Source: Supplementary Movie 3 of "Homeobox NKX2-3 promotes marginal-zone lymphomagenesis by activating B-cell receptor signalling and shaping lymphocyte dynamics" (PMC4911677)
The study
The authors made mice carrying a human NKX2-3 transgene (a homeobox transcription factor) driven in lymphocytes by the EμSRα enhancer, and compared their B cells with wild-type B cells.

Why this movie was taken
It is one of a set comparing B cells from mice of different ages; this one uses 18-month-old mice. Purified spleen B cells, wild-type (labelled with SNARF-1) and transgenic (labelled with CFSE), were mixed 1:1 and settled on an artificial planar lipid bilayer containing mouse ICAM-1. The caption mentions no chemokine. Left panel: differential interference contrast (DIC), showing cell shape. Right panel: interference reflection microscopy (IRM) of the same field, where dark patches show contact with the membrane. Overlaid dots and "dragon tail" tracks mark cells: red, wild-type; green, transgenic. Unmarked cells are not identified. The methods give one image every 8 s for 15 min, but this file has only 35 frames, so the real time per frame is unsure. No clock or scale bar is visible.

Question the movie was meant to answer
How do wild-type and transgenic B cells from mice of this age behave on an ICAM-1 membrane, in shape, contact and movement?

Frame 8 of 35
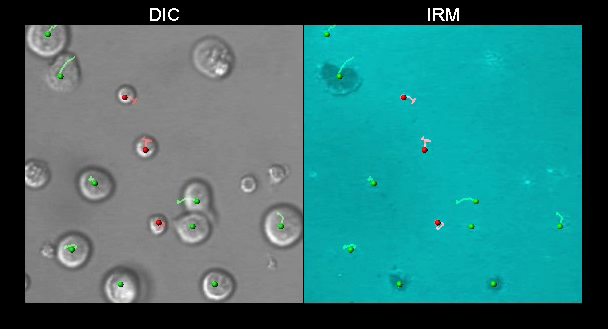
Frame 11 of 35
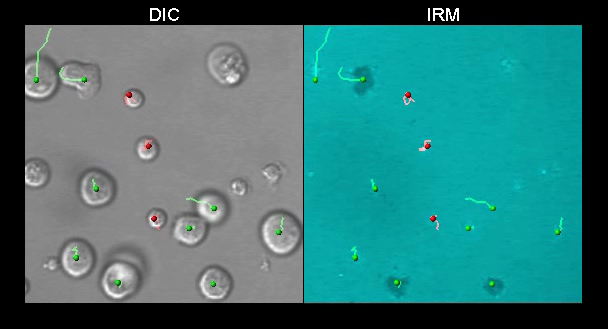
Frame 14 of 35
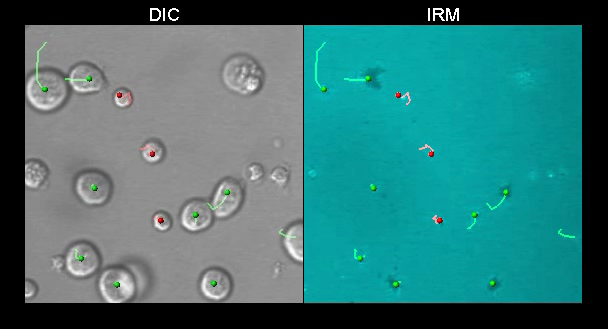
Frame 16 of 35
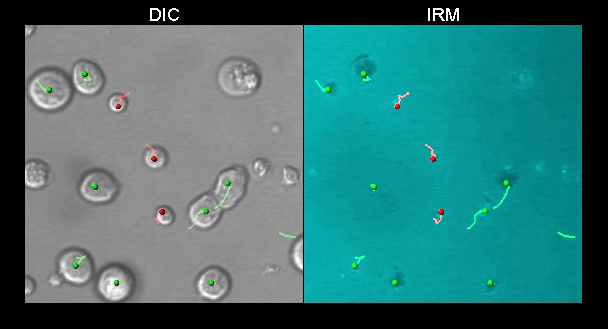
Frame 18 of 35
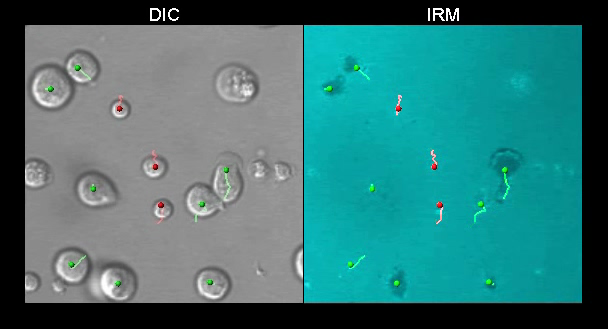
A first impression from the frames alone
Only cells in side-by-side pairs start crawling, and their fronts mostly face away from the partner. Frames: both clear crawlers belong to a touching pair. The central leader builds its contact and lamella at the end opposite its partner (frames 13-26). The edge crawler's fronts at frames 11-13 and 28-30 also point away from its neighbour. Solitary transgenic cells that gain contact (the former teardrop cell and the lower-border cell without an overlying cell) do not travel. The edge crawler loses its contact around the time it parts from its neighbour (frames 31-33), whereas the central leader keeps going after parting. Known: cell-cell contact can set a rear and orient protrusion elsewhere in other motile cells. Inference: the junction may act as a polarity cue that replaces the missing chemokine, which would make the apparent spontaneous motility depend on cell density. Against it: the edge crawler's first advance (frames 5-8) and its frame 16 front are not clearly directed away from the neighbour, and there are only two pairs.

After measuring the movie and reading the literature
Touching a neighbour is not needed for crawling
In this field both crawling transgenic B cells did set off beside a partner, but 2 of the 4 touching cells that gripped the membrane stayed put, and in the younger-mouse movie 2 or 3 cells crawled while clearly alone, so a neighbour is not needed to keep crawling; whether it helps a cell start was not tested.

B cells carrying the NKX2-3 transgene can crawl on ICAM-1 without chemokine. The first reader saw that both crawlers in this 18-month field began beside a partner, and proposed the junction as a polarity cue. One needed test could not be run: no movie clearly shows a solitary round cell starting to crawl, and only one 18-month field without chemokine exists. What follows concerns whether pairing is required for crawling and whether it sets direction.

The observation is partly right. Both crawlers (2 of 2) start paired, with excursions of 148 and 53 px, and neither of two solitary adherent cells travels (30 and 8 px). But of four paired adherent cells two crawl and two do not; against none of two solitary cells this gives p=0.47. The leader waited 13 frames in its pair before touching the membrane. Its follower moved 58 px with almost no membrane contact in 19 of 20 frames, as if towed, a single case.

Direction is not consistent. The leader moves away in 10 of 11 steps, the edge crawler in only 7 or 8 of 14 depending on how the neighbour is chosen. In the 6-month movie one adherent cell moves away in 0 of 11 steps and towards in 8; one in the 18-month CXCL12 movie is 3 away and 5 towards of 10. Over six movies, 5 of 9 scorable transgenic cells move mostly away.

The 12-month movie without chemokine shows that a neighbour is not required to keep crawling. Three of four adherent transgenic track segments, from two or three cells, travel 3.4-5.6 diameters while at least 1.6 diameters from any marked cell. Against this, they were already adherent when tracking began, the fourth stayed nearly in place, and two non-adherent cells were displaced 3.3-3.6 diameters, so I counted adherent frames only; correcting for median drift does not remove the runs. The 12-month cells may also differ from 18-month tumour cells, and in the 18-month CXCL12 movie paired cells again travelled further than the isolated one.

The likeliest account (about 0.7, inferred) is intrinsic, intermittent crawling in a minority of sticky cells that often have neighbours. The paper plots about 15% motile cells at this age, population-level LFA-1, Lyn and Syk dependence, and separate clustering, but does not analyse pairs. Protrusions turning away from a contact are already described in human B cells (PMC5895587). What remains is one well-directed cell and one towing event.

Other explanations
1. Junction acts as trigger for crawling: about 0.1. For: 2 of 2 crawlers in the main movie were paired; 29% of paired against 0% of solitary adherent windows moved >0.7 diameter, all from two cells. Against: 2 of 4 paired adherent cells stayed; 13-frame wait; 2-3 solitary 12-month crawlers (which speaks to maintenance, not onset).
2. Junction biases direction by contact inhibition of locomotion: about 0.15. For: leader 10/11; 5 of 9 cells over six movies mostly away. Against: edge crawler 7-8 of 14; 6-month cell 0/11 away and 8/11 towards; 18-month CXCL12 cell 3/10 away, 5/10 towards.
3. Steric geometry, free side is the only room to spread: about 0.5 as a contributor to the leader's direction. No steric null was computed; the 6-month cell moving towards its partner shows that an obstacle does not always block it.
4. Reverse causation, sticky integrin-active cells both crawl and pair: about 0.4, untested. The paper reports raised LFA-1/ICAM-1 and clustering (Fig. 6a,f).
5. Drift or dot jitter: rejected for the leader (drift <=3 px net, at most 9.5 px); not rejected for sub-10 px movements or for non-adherent 12-month cells.
Rivals 2-4 are compatible with the best explanation, so the values do not sum to one.

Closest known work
Nearest opened: PMC5895587 (Rey-Barroso 2018). Human JY B cells on collagen IV or fibronectin: colliding protrusions retract and reorient away from the inter-cellular contact; contact inhibition of locomotion is suggested on fibronectin. Same: B cells, protrusion away from partner. Differs: ECM not an ICAM-1 bilayer, human line, contact not claimed to start crawling.
PMC3995717 (CLL cells, opened): amoeboid motility plus transient homotypic contacts in high-density culture, separate from the chemokine response. No angle to partner in the passages read.
PMC4911677 (source, opened): motility and clustering reported separately.
PMC2913244 and PMC4761371 (abstracts only): contact-set polarity in neural crest; review.
Left as new: only the setting (NKX2-3 cells on ICAM-1), one cell with a clear away direction and one apparent towing event.

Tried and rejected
IRM-patch centroid as front angle: offsets mostly 1-9 px, rejected in favour of 2-frame track displacement. Paired against solitary inside the main movie: p=0.47 or 1.0, uninformative. Solitary excursion of 6.8 diameters (frames 3-24) was withdrawn: it includes frames at the lower field edge; the clean run is 5.6 diameters, frames 3-16. Raw displacement alone as proof of crawling: rejected, because non-adherent 12-month cells also moved; only adherent frames were counted. Neighbour distances use marked cells; unmarked ones were checked by eye only. Segmentation control: edge cell 838 px² at frame 8 where a large dark patch is visible, WT cells at most 8 px². Not run: a steric null for angles, low-density or deliberately joined doublets.

